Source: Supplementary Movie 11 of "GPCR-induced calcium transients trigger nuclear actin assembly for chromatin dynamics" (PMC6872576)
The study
The authors add receptor ligands or calcium-raising drugs to living mouse NIH3T3 fibroblasts, film actin in the nucleus, and test what the formin INF2, an actin regulator, does in it.

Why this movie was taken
It is one of a set comparing CRISPR control and INF2-knockout cells given the ionophore A23187 or the receptor ligand LPA. From the file order, this should be INF2-knockout cells given 20 µM LPA at time zero; its own full description was not available. Gray is nAC-GFP, a stably expressed anti-actin nanobody probe with a nuclear localization sequence. Red is AC-mCherry-NES, a transfected actin probe with a nuclear export signal, marking cytoplasmic actin; only some cells carry it. Left panel: gray alone; right panel: gray and red merged. The clock reads 00:00 to 02:55 (min:s), 36 frames, about 5 s apart. Scale bar 20 µm (given for the companion movies).

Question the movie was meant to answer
In cells lacking INF2, does the actin signal in the nucleus or cytoplasm change after LPA, and if so when and where?

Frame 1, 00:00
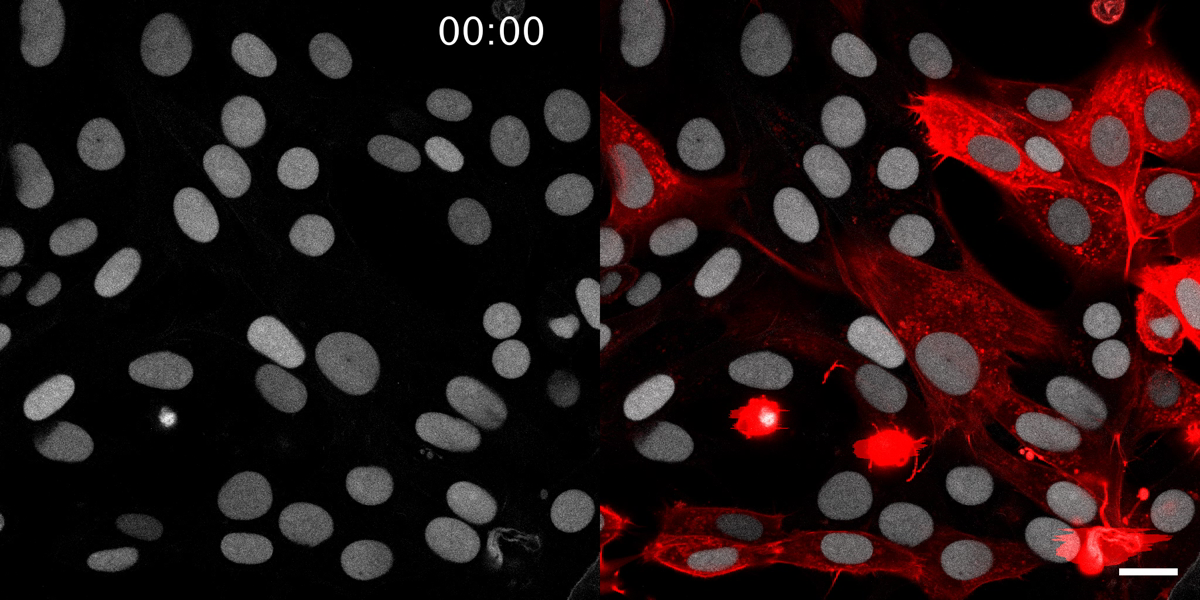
These fibroblasts keep actin in two compartments separated by the nuclear envelope, each with its own probe. LPA receptors couple through Gq to phospholipase C and calcium release, and through G12/13 to RhoA and contractility. In other work, calcium elevation activates INF2, a formin on the ER that is continuous with the outer nuclear membrane, producing a transient burst of filaments around and inside the nucleus. If these are knockout cells, as the file order suggests, the test is whether LPA can still trigger that burst without INF2.

At time zero the nuclei look unstimulated: nAC-GFP fills them almost evenly, with no filaments, bright rim or patches, as expected if the probe is mostly free or bound to actin monomers or short, unresolved filaments. Brightness differences between nuclei probably reflect probe expression. In transfected cells, AC-mCherry-NES marks an already built cytoskeleton of fibre bundles, bright cell edges and short spikes, plus perinuclear puncta that may be actin on vesicles or probe aggregates. No actin ring encircles the nuclei of the spread cells. So cytoplasmic filaments assemble without INF2, presumably through other formins and Arp2/3. The compact, intensely labelled cells are probably detaching or dying, and are poor witnesses to the response.

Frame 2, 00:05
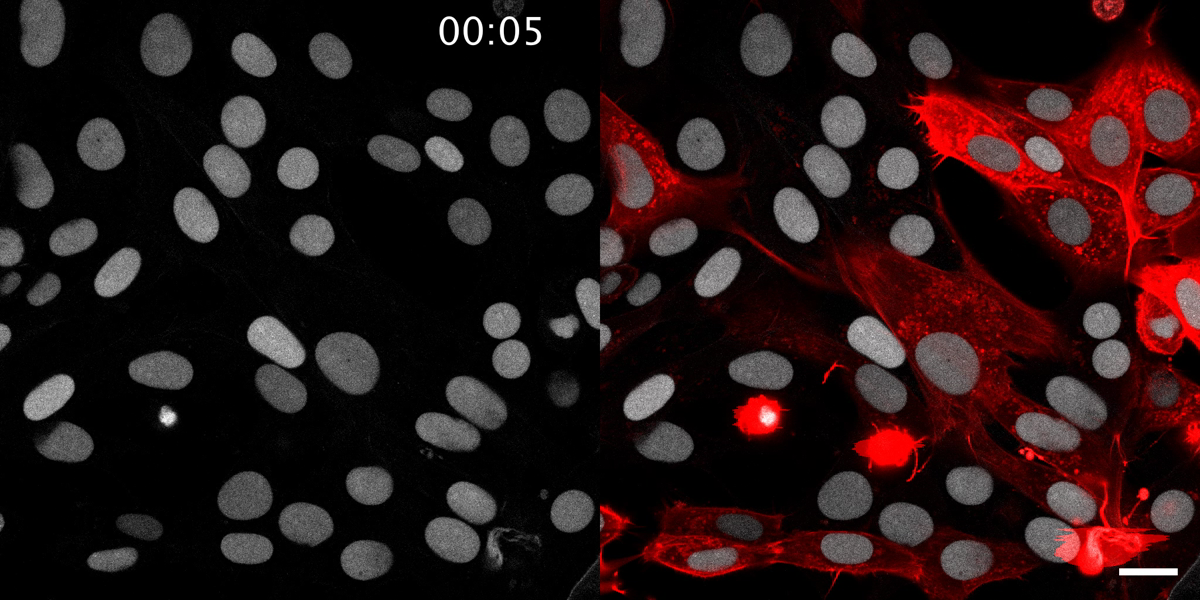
Neither actin compartment has visibly responded in the first five seconds. nAC-GFP still fills each nucleus evenly, with no filaments or bright rim forming, and nuclear outlines are unchanged. In the transfected cells, AC-mCherry-NES marks the same fibre bundles, edges and perinuclear puncta, with no actin gathering around the nuclei and no retraction of cell edges.

This early stillness says little yet about INF2. LPA must first mix through the medium and bind its receptors, then Gq must drive phospholipase C to make IP3 and release calcium from the ER; in other cells this typically takes seconds to tens of seconds. Contraction through G12/13 and RhoA is usually slower still. The cells have therefore probably not passed the signalling lag, and with no calcium reporter here the calcium rise itself cannot be seen. For now the frame serves as a second baseline, showing that both actin pools are stable from one frame to the next.

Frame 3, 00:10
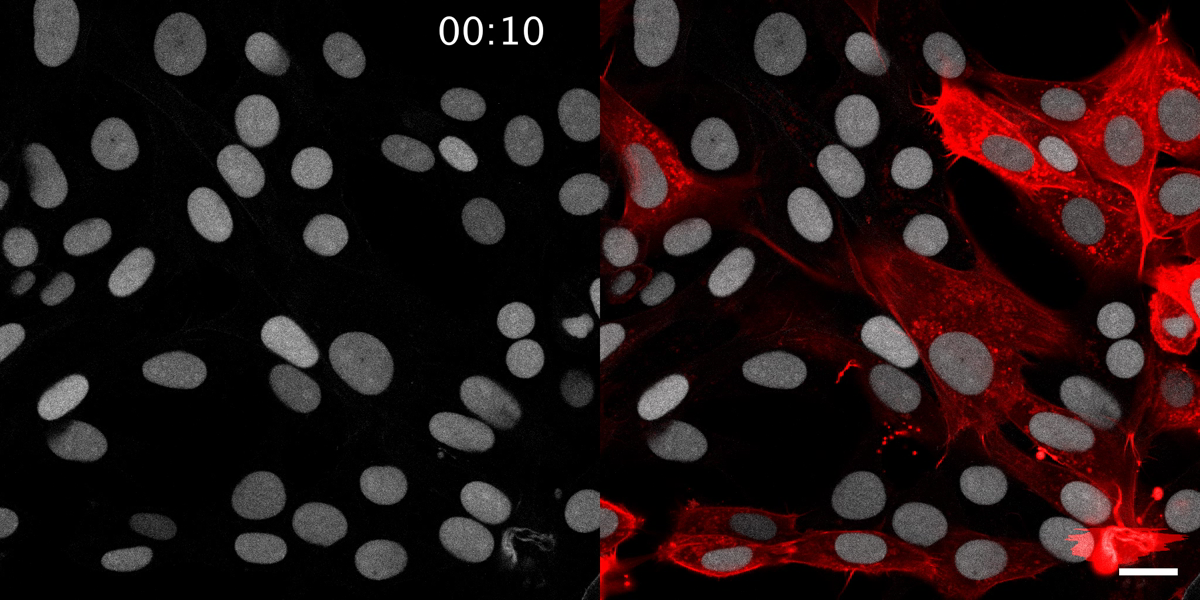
Three rounded or compact cells have come off the substrate, while the spread fibroblasts have held on without a visible actin response. Two were intensely labelled, and the third was a rounded cell at the field's edge. One left AC-mCherry-NES-positive specks where it sat, probably torn adhesions or retraction fibres, which supports the earlier reading that these cells were weakly attached. Losing all three within five seconds, as the whole field shifts by about 5 µm, suggests fluid flow rather than LPA-driven contraction, which would round cells more gradually.

That flow may be the LPA addition itself. If so, the earlier notes started the signalling clock too soon, and receptor activation begins only about now.

nAC-GFP still fills the nuclei without a bright rim or filaments. A few look faintly mottled or shaded on one side. An AC-mCherry-NES fibre crosses the shaded end of one of them, so the optical plane has probably caught cytoplasm just outside that nucleus. AC-mCherry-NES shows no perinuclear ring, and the fibre bundles persist. The absence of a burst therefore still cannot be attributed to missing INF2.

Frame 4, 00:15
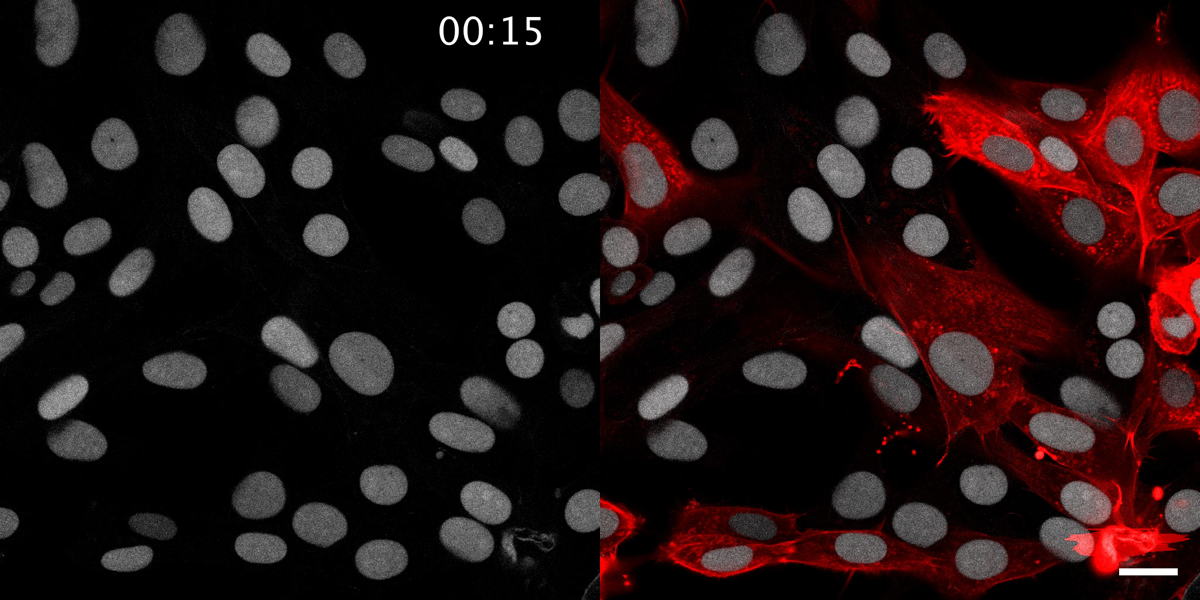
The nuclei still show no actin burst. nAC-GFP forms no bright rim or filaments; shading evens in some nuclei and appears in others, while a faint extra nucleus comes into view beside the brightest spread cell. Nuclear actin would not reorganise in such mixed ways at once, so the focal plane has most likely shifted.

The cytoplasmic cytoskeleton points the same way. Thin, spread margins fade, including the upper cells' corner and a fan-like lamella across the field, while fibres near the dim nucleus and over the upper cells sharpen and the brightest cell's edge becomes a comb-like fringe of short spikes. In other work, INF2 activation strips actin from the cell cortex as it builds it on the ER (PMC5140269), which could also dim edges. But the specks left by the detached cell dim too, and they have no living cell to respond. The plane has therefore probably risen away from the substrate, losing thin lamellae and gaining upper fibres and a higher-lying nucleus.

No actin ring has formed around the nuclei, and cell outlines have not retracted. In the companion control movie, LPA-evoked nuclear filaments are already appearing by 00:15, so the informative window is opening now.

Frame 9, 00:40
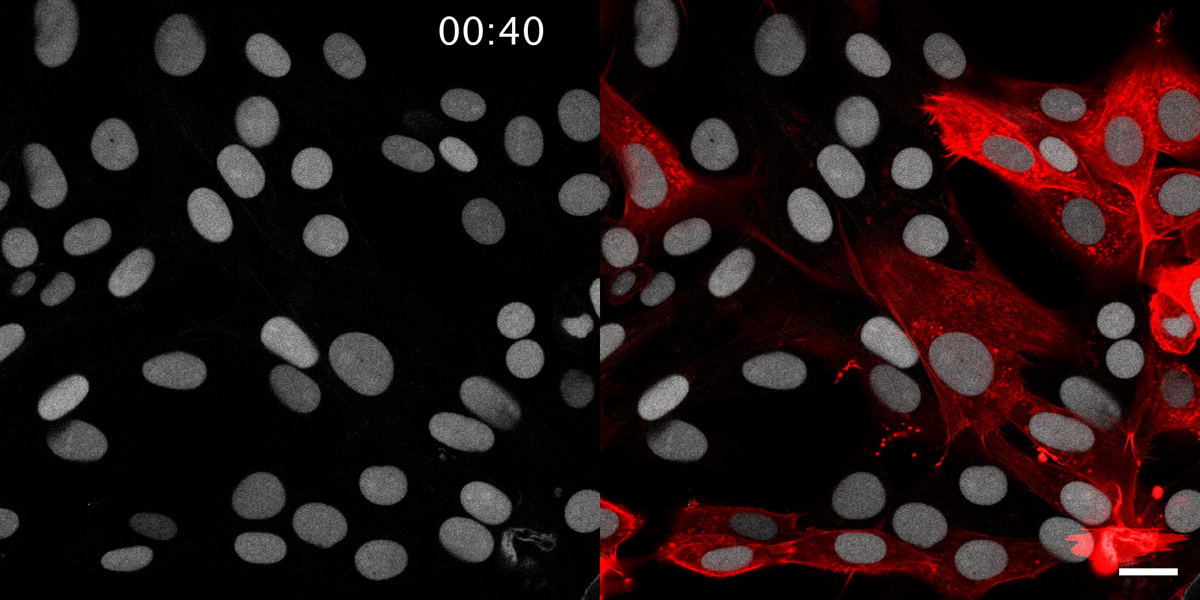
Both actin pools stay quiet through the period when a calcium-driven burst would be expected, about 30 s after the probable LPA arrival. In other work, INF2-dependent actin on the ER peaks in under a minute after calcium rises (PMC5140269). Here nAC-GFP remains even in the nuclei, with no filaments, patches or bright rim appearing even briefly, and AC-mCherry-NES forms no perinuclear ring. Focus changes only slowly now, so this stillness carries more weight than at 00:15.

The faint extra nucleus dims a little while spread margins regain some signal. Both fit a plane easing back toward the substrate, rather than cortical actin regrowing after a calcium-driven reset, because no perinuclear actin rose in exchange. Cell outlines hold too, so any contraction is still too weak or too slow to see.

In the companion control movie, LPA has by this time given several nuclei a bright rim or fine filaments. Their absence here fits loss of INF2, but does not prove it: these cells may not have raised calcium, new filaments may be too short to resolve, and many control nuclei also stay even.

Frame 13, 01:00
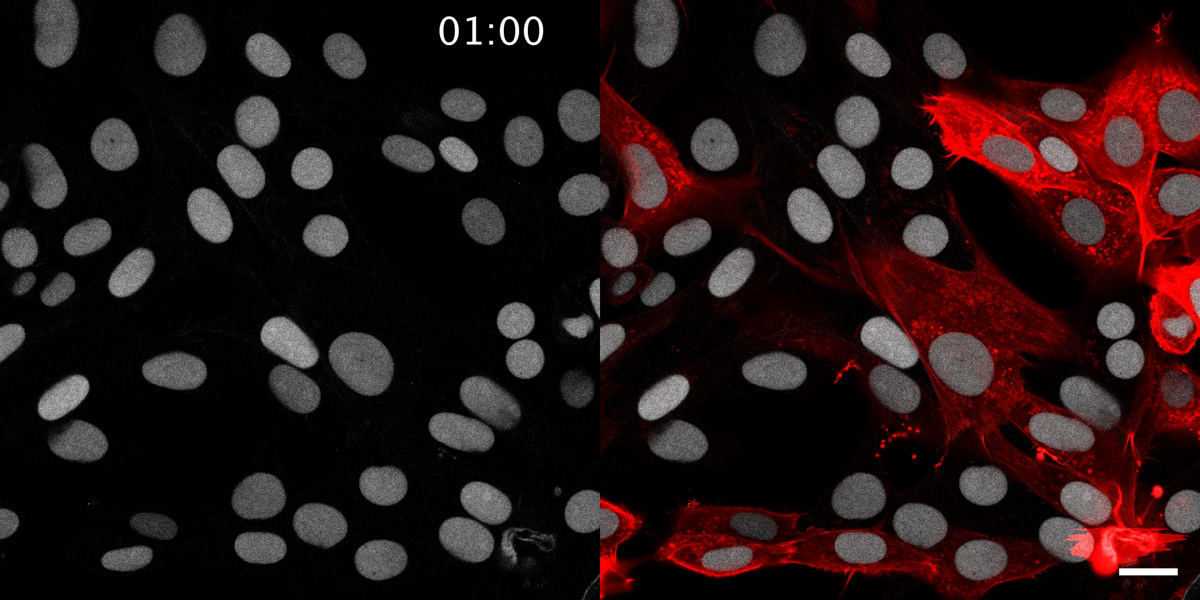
The fibroblasts pass through a further 20 s without a nuclear or perinuclear actin burst, now about 50 s after the probable LPA arrival. nAC-GFP stays even inside the nuclei, whose outlines hold, and AC-mCherry-NES forms no ring around them. With images every 5 s, a burst lasting tens of seconds should not have been missed, so a merely delayed response is becoming less likely, though a weak or unresolved one remains possible.

Actin along the edge of the brightest spread cell and beside its nucleus looks slightly stronger and crisper, which could be the start of slower G12/13–RhoA bundling, not needing INF2. However, the gain is shared across the field: thin margins of other cells, nAC-GFP in the nuclei and even the specks left by the detached cell all brighten a little, while the faint extra nucleus dims. Cell remnants cannot signal, so a continuing focus drift toward the substrate explains this better. No edge retracts, so contraction is still not evident.

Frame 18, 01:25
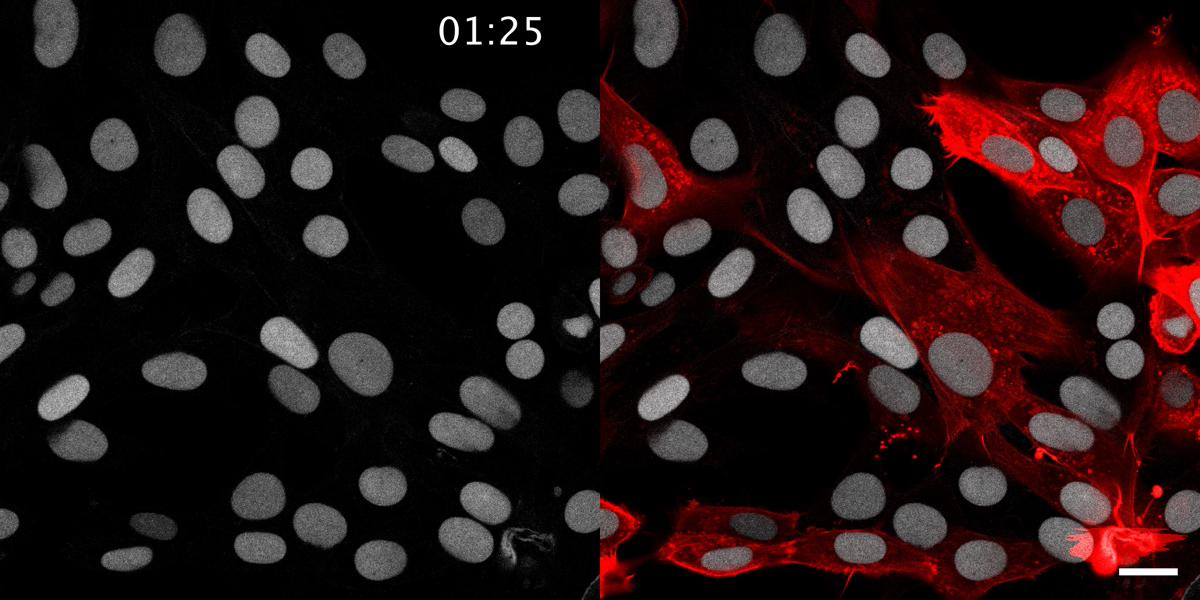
Neither actin pool visibly responds over these 25 s, which takes the cells to about 75 s after the probable LPA arrival. nAC-GFP stays even in the nuclei, with no passing rim or filaments, and AC-mCherry-NES forms no perinuclear ring. In other fibroblasts, the first LPA-evoked calcium peak usually begins to fall within a minute or so. The window for a calcium-triggered burst is therefore probably closing, if these cells raised calcium at all, and the continued quiet still fits loss of INF2 without proving it.

The brightest spread cell does not build on the slight edge strengthening suspected at 01:00. Its fringe of spikes and the bundles in its neighbours hold steady, so that hint was more likely focus drift than early RhoA-driven bundling. Cell borders and the gaps between cells also keep their shape, showing no measurable contraction. RhoA signalling could still be active, because it often takes minutes to remodel fibres and these cells already have many.

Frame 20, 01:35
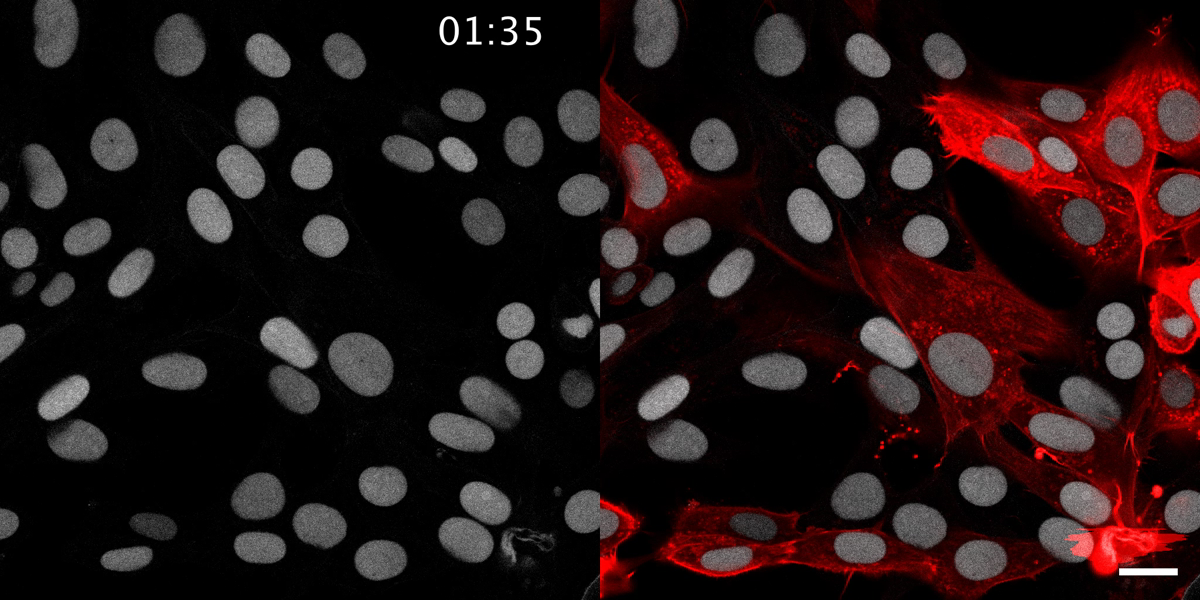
The fibroblasts still show no actin response over these 10 s, about 85 s after the probable LPA arrival. nAC-GFP stays even in the nuclei, with no filaments or rim, and AC-mCherry-NES forms no perinuclear ring.

Short fibres reappear near the dim nucleus and over the brightest spread cell and its neighbours. The faint extra nucleus beside that cell also brightens, and a nucleus on the opposite side of the field loses its one-sided shading. At the same moment thin lamellae and the specks left by the detached cell fade. This is the same combination seen at 00:15, so a focal plane lifted away from the substrate, into upper fibres, explains it better than RhoA-driven bundling. Cell edges and gaps hold their shape, so contraction is still not evident.

Nuclei are equally quiet in cells with and without visible AC-mCherry-NES. The transfected cytoplasmic probe is therefore unlikely to be what suppresses a nuclear burst, which leaves loss of INF2, or a weak calcium rise, as the likelier reasons.

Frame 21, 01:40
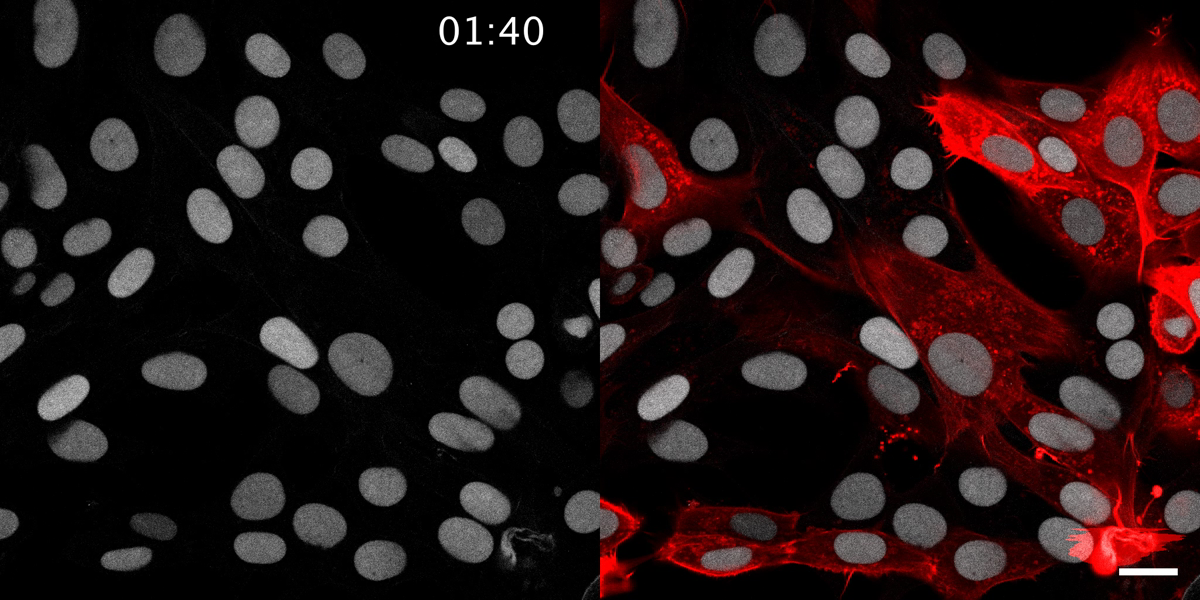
The fibroblasts still mount no actin response, about 90 s after the probable LPA arrival. nAC-GFP stays even in the nuclei, without filaments or a bright rim, and AC-mCherry-NES forms no perinuclear ring.

The fibre pattern of 01:35 has partly reversed within 5 s. Short bundles near the dim nucleus beside the brightest spread cell fade, while puncta around that nucleus stand out more, and the faint extra nucleus nearly disappears. RhoA-built stress fibres would not be expected to come apart that fast, nor would they hide a nucleus. Thin lamellae and the specks of the detached cell brighten together, so the focal plane has probably dropped back toward the substrate. This suggests that the short bundles lie in the upper part of the cell, and that more of the puncta sit below them, as vesicle-associated actin or probe aggregates could.

The central cell's border along the gap looks sharper but has not moved, so contraction is still not evident.

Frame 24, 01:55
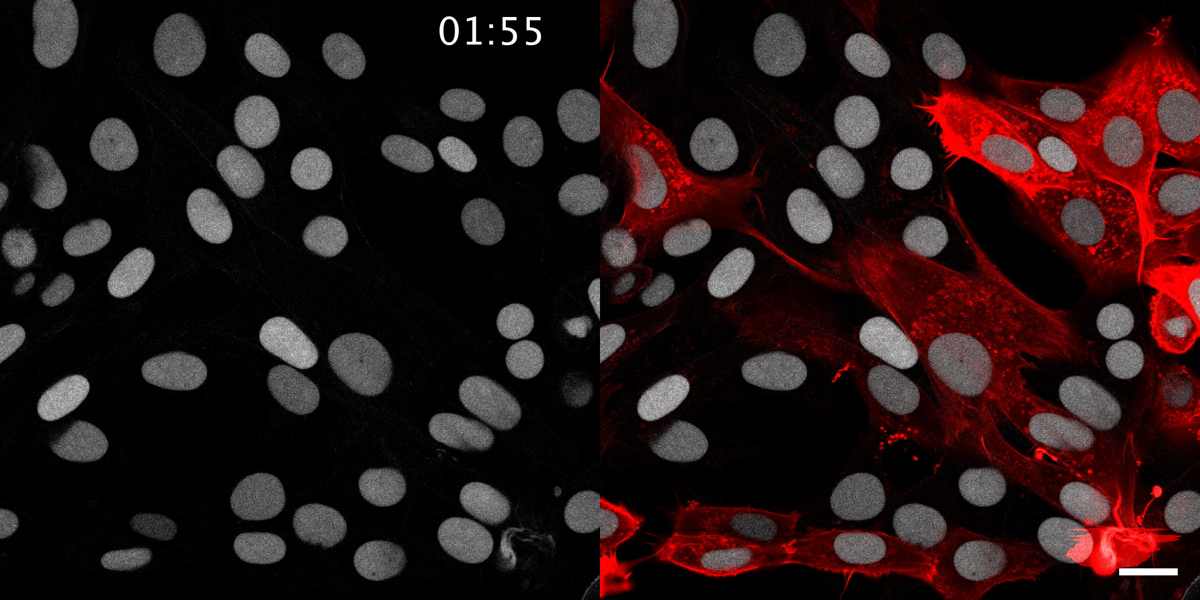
The fibroblasts still assemble no visible nuclear or perinuclear actin, now about 105 s after the probable LPA arrival. nAC-GFP stays even inside steady nuclear outlines at every 5 s step, and AC-mCherry-NES forms no perinuclear ring. This extends the quiet past the expected first calcium peak, but adds little new evidence that INF2 loss is the cause.

The one trend is in the cytoplasm. AC-mCherry-NES puncta stand out more around the dim nucleus beside the brightest spread cell, within that bright cell, and in the central cell, and a fan-like lamella across the field brightens. LPA could in principle promote actin assembly on endosomes, as receptors are internalised, or in protruding edges. However, the puncta were there from the start, the lamella does not advance, and the specks left by the detached cell brighten too. Continuing the trend seen at 01:40, a focal plane slightly nearer the substrate is the likelier cause.

The edge spikes, cell borders and the gap beside the central cell hold their shape, so RhoA-driven contraction is still not measurable.

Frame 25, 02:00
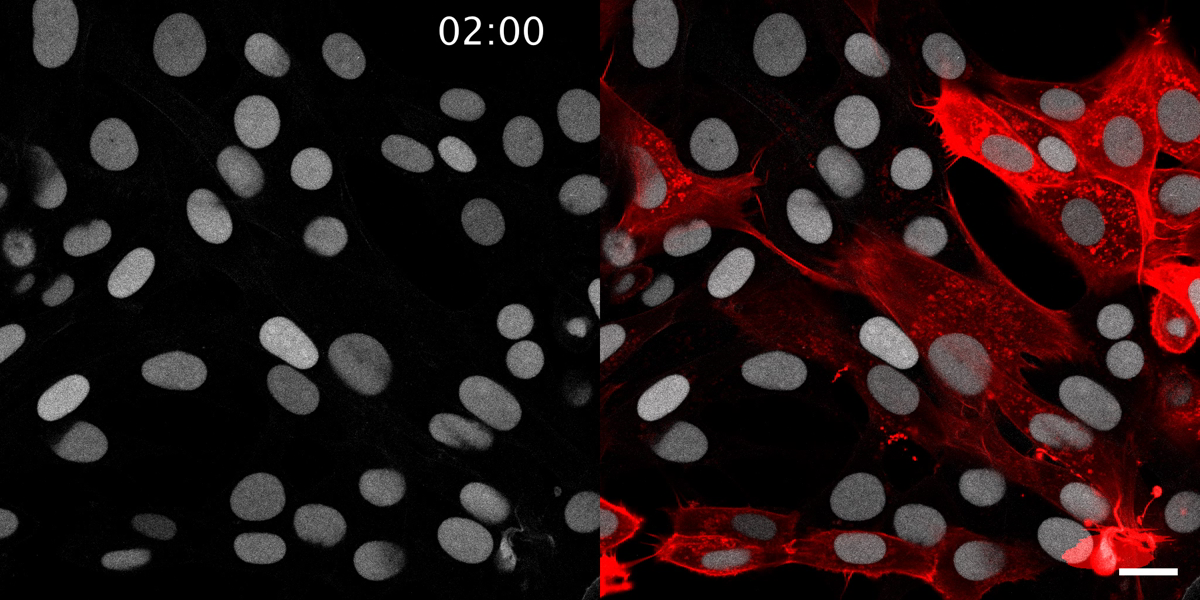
The fibroblasts still build no nuclear or perinuclear actin burst, about 110 s after the probable LPA arrival, but their basal actin comes abruptly into view. Within 5 s, AC-mCherry-NES brightens by about half in the fan-like lamella and sharpens along the gap border and in the thin cable joining that lamella to the central cell. These edges do not advance, and nuclear profiles shrink slightly at the same time, so the plane has probably dropped to the flat base of the cells rather than LPA having built new lamellar actin.

nAC-GFP forms no rim or network. One-sided shading returns in several scattered nuclei, and AC-mCherry-NES now overlaps part of the large central nucleus. The nuclear envelope probably has not broken or leaked there, because the nucleus keeps its outline. More likely the plane grazes the underside of these nuclei and takes in the cytoplasm below. The more numerous puncta around the dim nucleus are likewise too widespread for new endosomal actin made within 5 s, and probably lie near the cell base.

A thin AC-mCherry-NES fibre crosses the shaded end of a nucleus near the upper cells, exactly as at 00:10. It is probably a basal stress fibre beneath the nucleus, not a nuclear filament. Borders and spikes hold, so contraction remains unmeasurable.

